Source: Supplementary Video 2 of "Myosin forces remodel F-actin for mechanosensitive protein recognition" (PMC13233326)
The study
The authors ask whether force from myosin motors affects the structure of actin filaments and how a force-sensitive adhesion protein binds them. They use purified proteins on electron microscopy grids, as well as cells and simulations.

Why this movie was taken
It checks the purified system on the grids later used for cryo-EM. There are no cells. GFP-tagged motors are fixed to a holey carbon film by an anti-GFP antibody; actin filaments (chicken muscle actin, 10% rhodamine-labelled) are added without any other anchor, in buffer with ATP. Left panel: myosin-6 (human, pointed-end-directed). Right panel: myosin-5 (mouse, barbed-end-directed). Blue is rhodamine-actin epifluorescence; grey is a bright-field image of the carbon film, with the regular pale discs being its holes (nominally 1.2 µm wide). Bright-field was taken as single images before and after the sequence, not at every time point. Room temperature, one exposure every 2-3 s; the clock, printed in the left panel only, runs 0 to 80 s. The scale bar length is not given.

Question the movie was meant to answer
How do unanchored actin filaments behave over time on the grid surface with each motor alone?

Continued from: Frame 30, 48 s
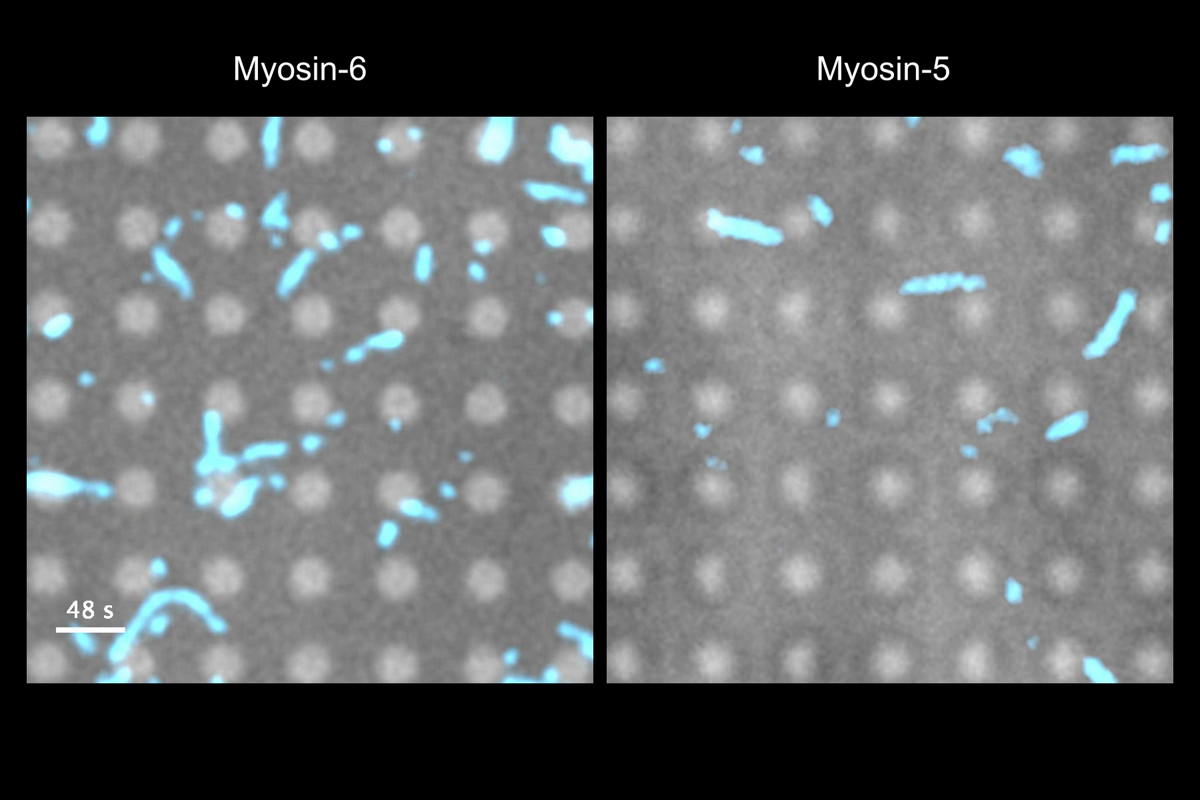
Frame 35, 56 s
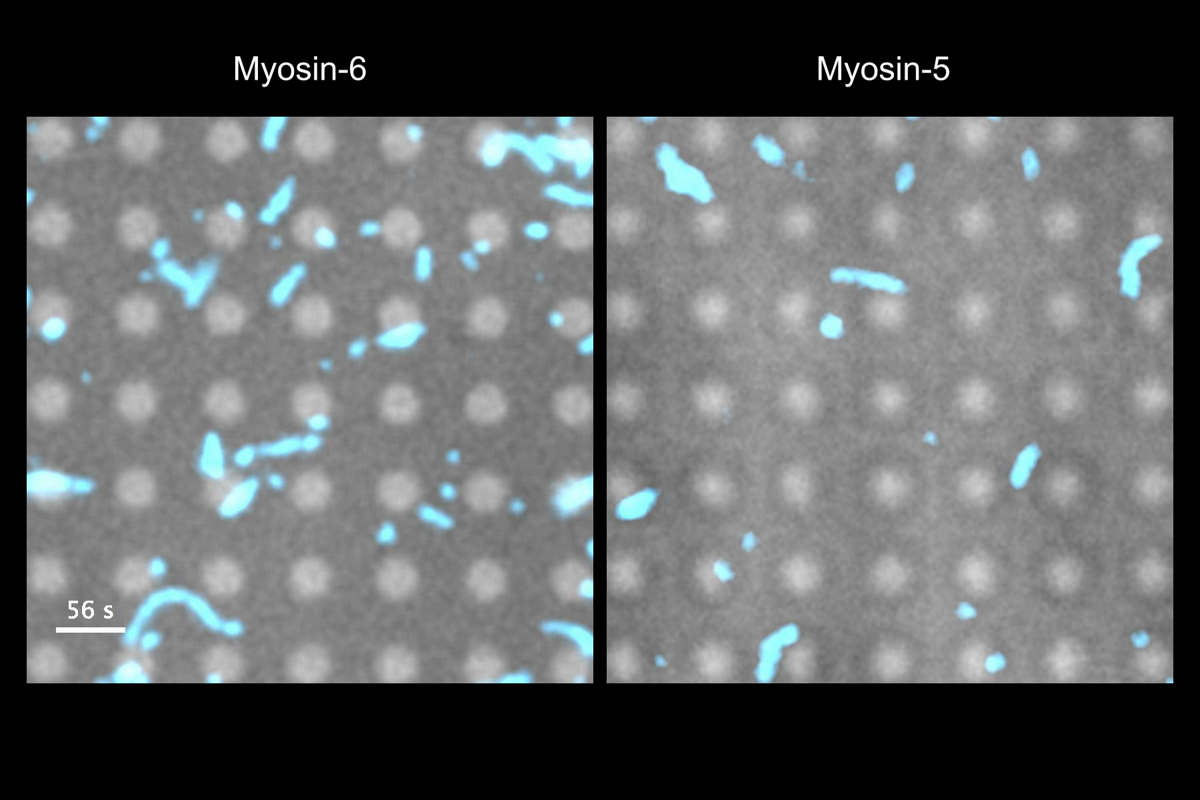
Myosin-5 keeps gliding actin at roughly 0.2-0.3 µm/s, but very short filaments can drop from view at the holes. Two compact pieces reach hole edges; one has gone 2 s later, and the other is only a small faint spot over its hole at 54 s and invisible at 56 s, when a faint trace shows beside the first hole. Long filaments cross without fading. A short piece over the gap probably loses most of its motors and swings or sinks out of focus; whether it is lost to solution cannot be told yet. Elsewhere, the central long filament advances about 2 µm, bowing and straightening, and the upper-left one turns, then overlaps an oncoming short piece in another temporary Y.

Myosin-6 slides the lower-left arch along its own curve at about 0.06 µm/s and pulls the central clump into distinct strands, so these filaments were not permanently joined. Near the top right, a bright patch blurs and becomes a wavy strand spanning to its neighbour within about 2 s. That is too fast for gliding, so a loosely held bundle probably released and was recaptured. A strand also throws out a blurred arm, forming a V at 56 s: either new actin is landing or part of the strand has come loose and is swinging.

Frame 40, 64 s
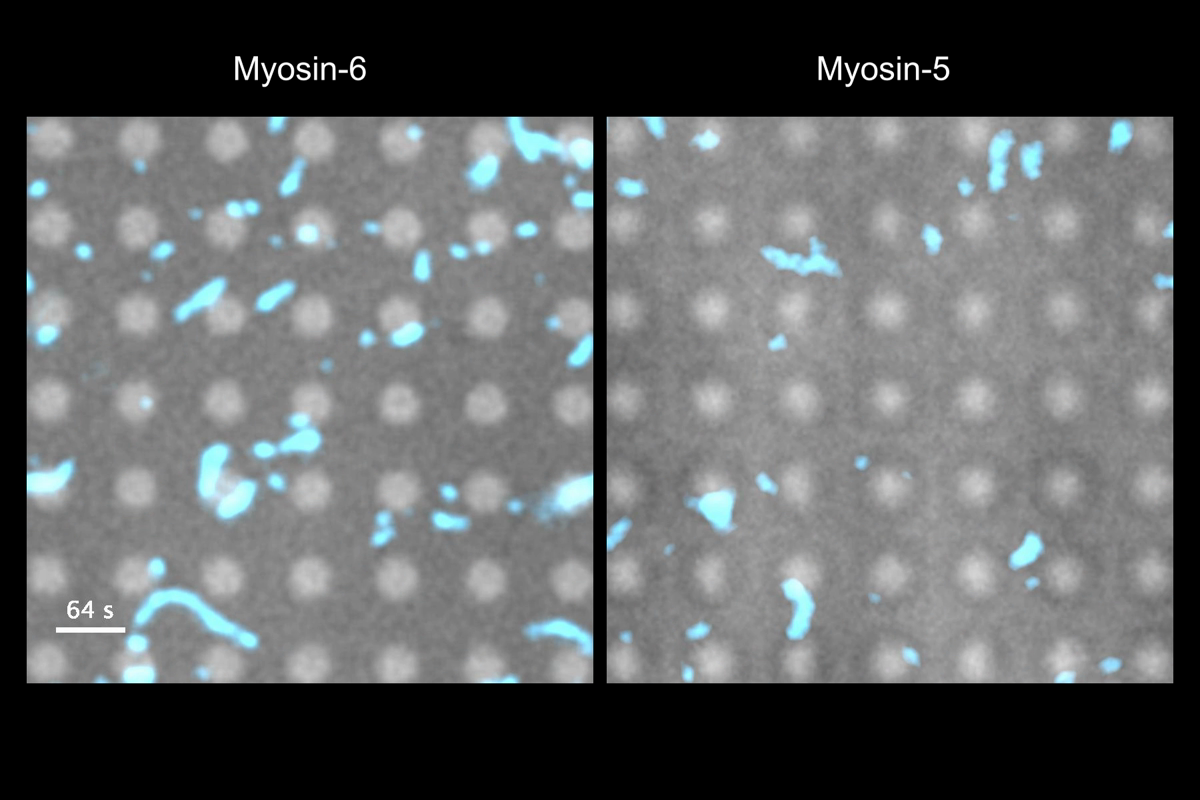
Myosin-5 motors keep sliding actin at about 0.25-0.3 µm/s and undo another overlap. A compact piece at a hole edge separates into two short filaments: one leaves down and left, while the other runs into the central long filament and emerges from its far side. By 58 s a small piece has come into view just past each of the two holes where short pieces had faded. One lies where ordinary gliding across the gap would have put it, so such pieces were probably hidden over the hole and caught again and not lost, although new arrivals are possible. The upper-left Y also separates. One filament slows as its tip curves at another hole edge, perhaps a brief hold.

Myosin-6 shows that the V-shaped strand was probably one filament swinging: one arm vanishes as the blurred arm sharpens within 2 s, pivoting near the vertex. The strand then glides at about 0.07 µm/s, so whatever held it was not permanent. The arch creeps along its curve at about 0.07 µm/s, and the top-right wavy strand splits from a bright piece. A patch at the right edge stays blurred, perhaps actin only partly held by motors.

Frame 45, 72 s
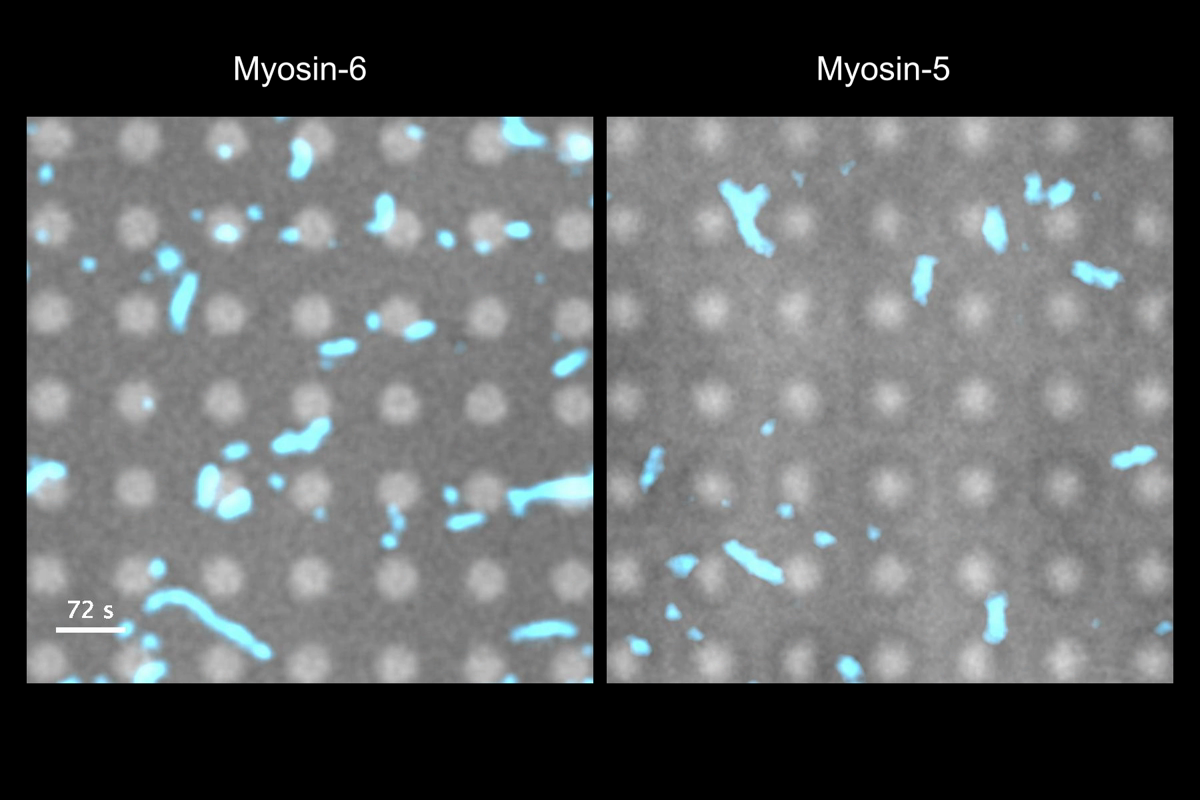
Myosin-6 mostly glides its actin slowly, but loosely held pieces let go repeatedly in these seconds. The bright piece near the top right is gone at 66 s. Two neighbouring strands creep at about 0.05-0.06 µm/s until 68 s; by 70 s one has swung upright and the other has blurred, and by 72 s the second is gone and a sharp strand lies nearly 3 µm away. A third piece, to their right, turns and then disappears as another appears about 2 µm off. Gliding is far too slow for such jumps, so these probably detached and some were recaptured, although new arrivals are possible. The jumps point different ways, which argues against flow. The blurred right-edge actin sharpens into a strand within 2 s, consistent with motors catching a loose portion. The arch still creeps at 0.06-0.07 µm/s and flattens as its tail leaves the bend.

Myosin-5 keeps gliding actin at about 0.23-0.3 µm/s. A compact patch breaks up into short filaments, and the upper-left filament forms another temporary-looking Y with an oncoming piece. Elsewhere, a short piece catches a slower one travelling the same way. Their polarity probably matches, but overlap and end-to-end contact look alike.

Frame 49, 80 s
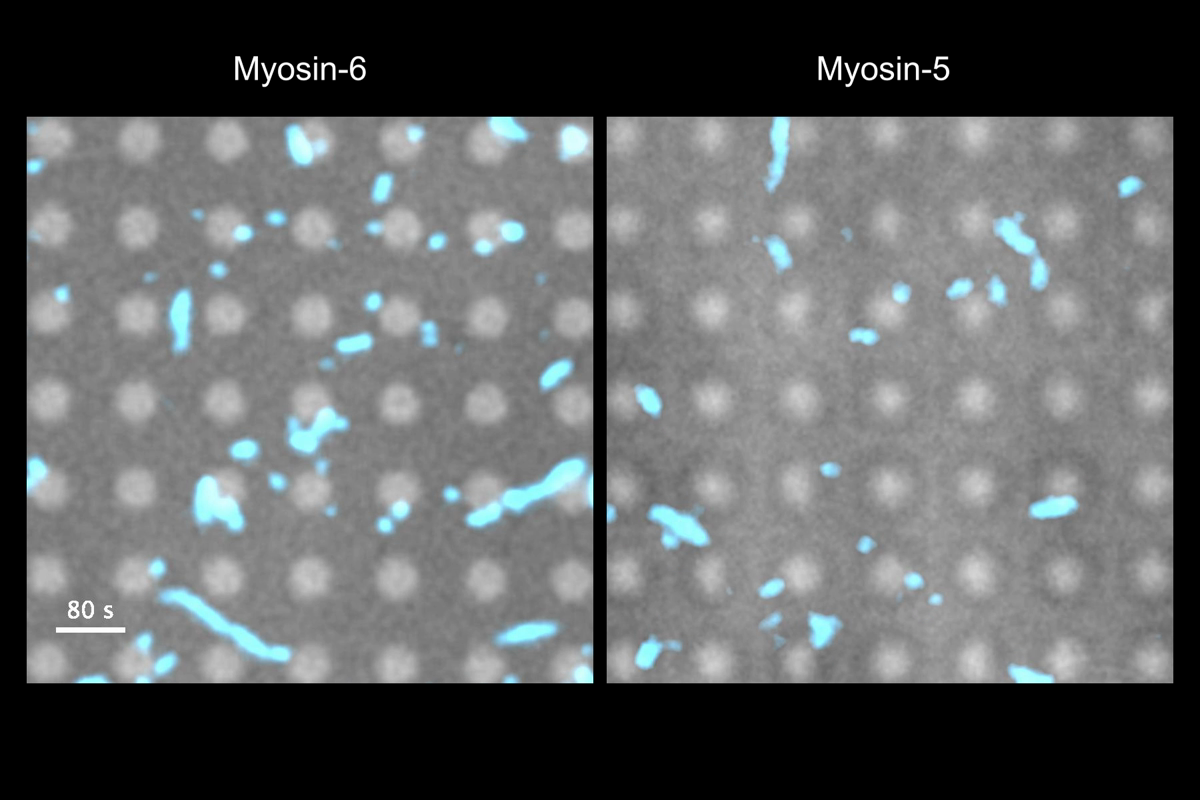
Myosin-5 is still gliding actin at about 0.25-0.3 µm/s at 80 s, so its motors have not run down or jammed. The upper-left Y comes apart, its long filament leaving upward, and a new Y at the upper right begins to resolve with a short piece at the long filament's trailing end: more crossings. Beside a hole, what looks like one filament curls into a tight arch by 78 s and is two short pieces by 80 s. Its apparent length had already swung between about 1.4 and 2 µm while still straight, as two overlapping filaments sliding along each other would do, so separation is likelier than a break; snapping is not excluded. The two short pieces that had met while travelling the same way also part: the front one turns away while the rear one lingers at a hole rim.

Myosin-6 remains several times slower. Its lower-left strand advances at about 0.07 µm/s and has now lost nearly all its arch, while the central clump spreads into a branched overlap. The field is by now mostly short pieces, with few long strands left. Both motors therefore still transport unanchored actin, and bends and holds are mostly local and transient.

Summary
Fixed myosin motors turn chemical energy into filament motion: each head binds actin, strokes, and lets go when it binds ATP. With the motors held on carbon, the actin moves instead. By 8 s both systems are gliding. Myosin-5 drives filaments at about 0.26 µm/s by the hole array, short and long alike, and is still doing so at 80 s. Its filaments travel in many directions, bend as their leading tips are redirected, and pass through one another's paths. The apparent branch at 20 s and the fork at 40 s both come apart, so they were crossings. Holds occur but can be brief: one filament stops from 8 to 18 s, then restarts.

Myosin-6 moves actin about four times more slowly, near 0.06 µm/s. Its crowded patches shear into separate strands, and its lower-left strand turns into an arch by 40 s, creeps along that curve, and is nearly straight at 80 s. On both motors a few pieces jump micrometres within about 2-4 s (myosin-5 at 4-8 s; myosin-6 near 46, 54 and 66-72 s), probably by detachment and recapture. ATP supply and motor activity evidently last the full 80 s.

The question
Without another anchor, actin glides over the grid surface with either motor alone, nearly continuously with myosin-5 and more slowly and patchily with myosin-6. The movie answers this clearly. Comparing 0, 20 and 40 s shows myosin-5 transport; 40, 56 and 80 s show the myosin-6 arch sliding along its path. Both preparations therefore contain active motors.

It answers only part of the wider issue. Gliding filaments probably bear little sustained net tension, but local bends show that forces act on them. The movie does not measure force, reveal filament polarity or confirm the opposite stepping directions. It also has no ATP-free or motor-free control.

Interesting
1. The myosin-6 field changes from long strands to short pieces: pieces under 1 µm rise from about 11 to 27, strands over 1.2 µm fall from about 18 to 8, and total visible length drops by about 40%. Myosin-5 shows no comparable rise in short pieces. Unbundling is visible, and motor-driven breakage, known to give more and shorter filaments in gliding assays (PMC7948409), could add to it; loss to solution, bleaching or export from the field could explain the falling total. I am confident of the change, not of the cause. Follow sparse two-colour filaments, with ATP-free and motor-free fields imaged alike.

2. Several compact myosin-6 spots stay put for 50 s or more while neighbours glide. One came off the forked end of the lower-left strand and is fixed from about 28 to 80 s, so it is probably actin and not a dye aggregate. Inactive motors or sticky film could hold such pieces. I am fairly sure they are immobile, but not why. Remove inactive motors beforehand, vary motor density, and image motor GFP with actin.

3. Short myosin-5 pieces fade at hole edges at 50-56 s, and similar ones appear just past the holes by 58 s. They may hang over the gap out of focus and be recaptured. Confidence is low to moderate. Compare continuous and holey carbon using faster imaging.

4. Overlapping myosin-6 strands separate, sometimes in opposite directions, suggesting that motors sort filaments by polarity. Confidence is moderate for sliding, low for polarity sorting. Label barbed ends and follow each pair.

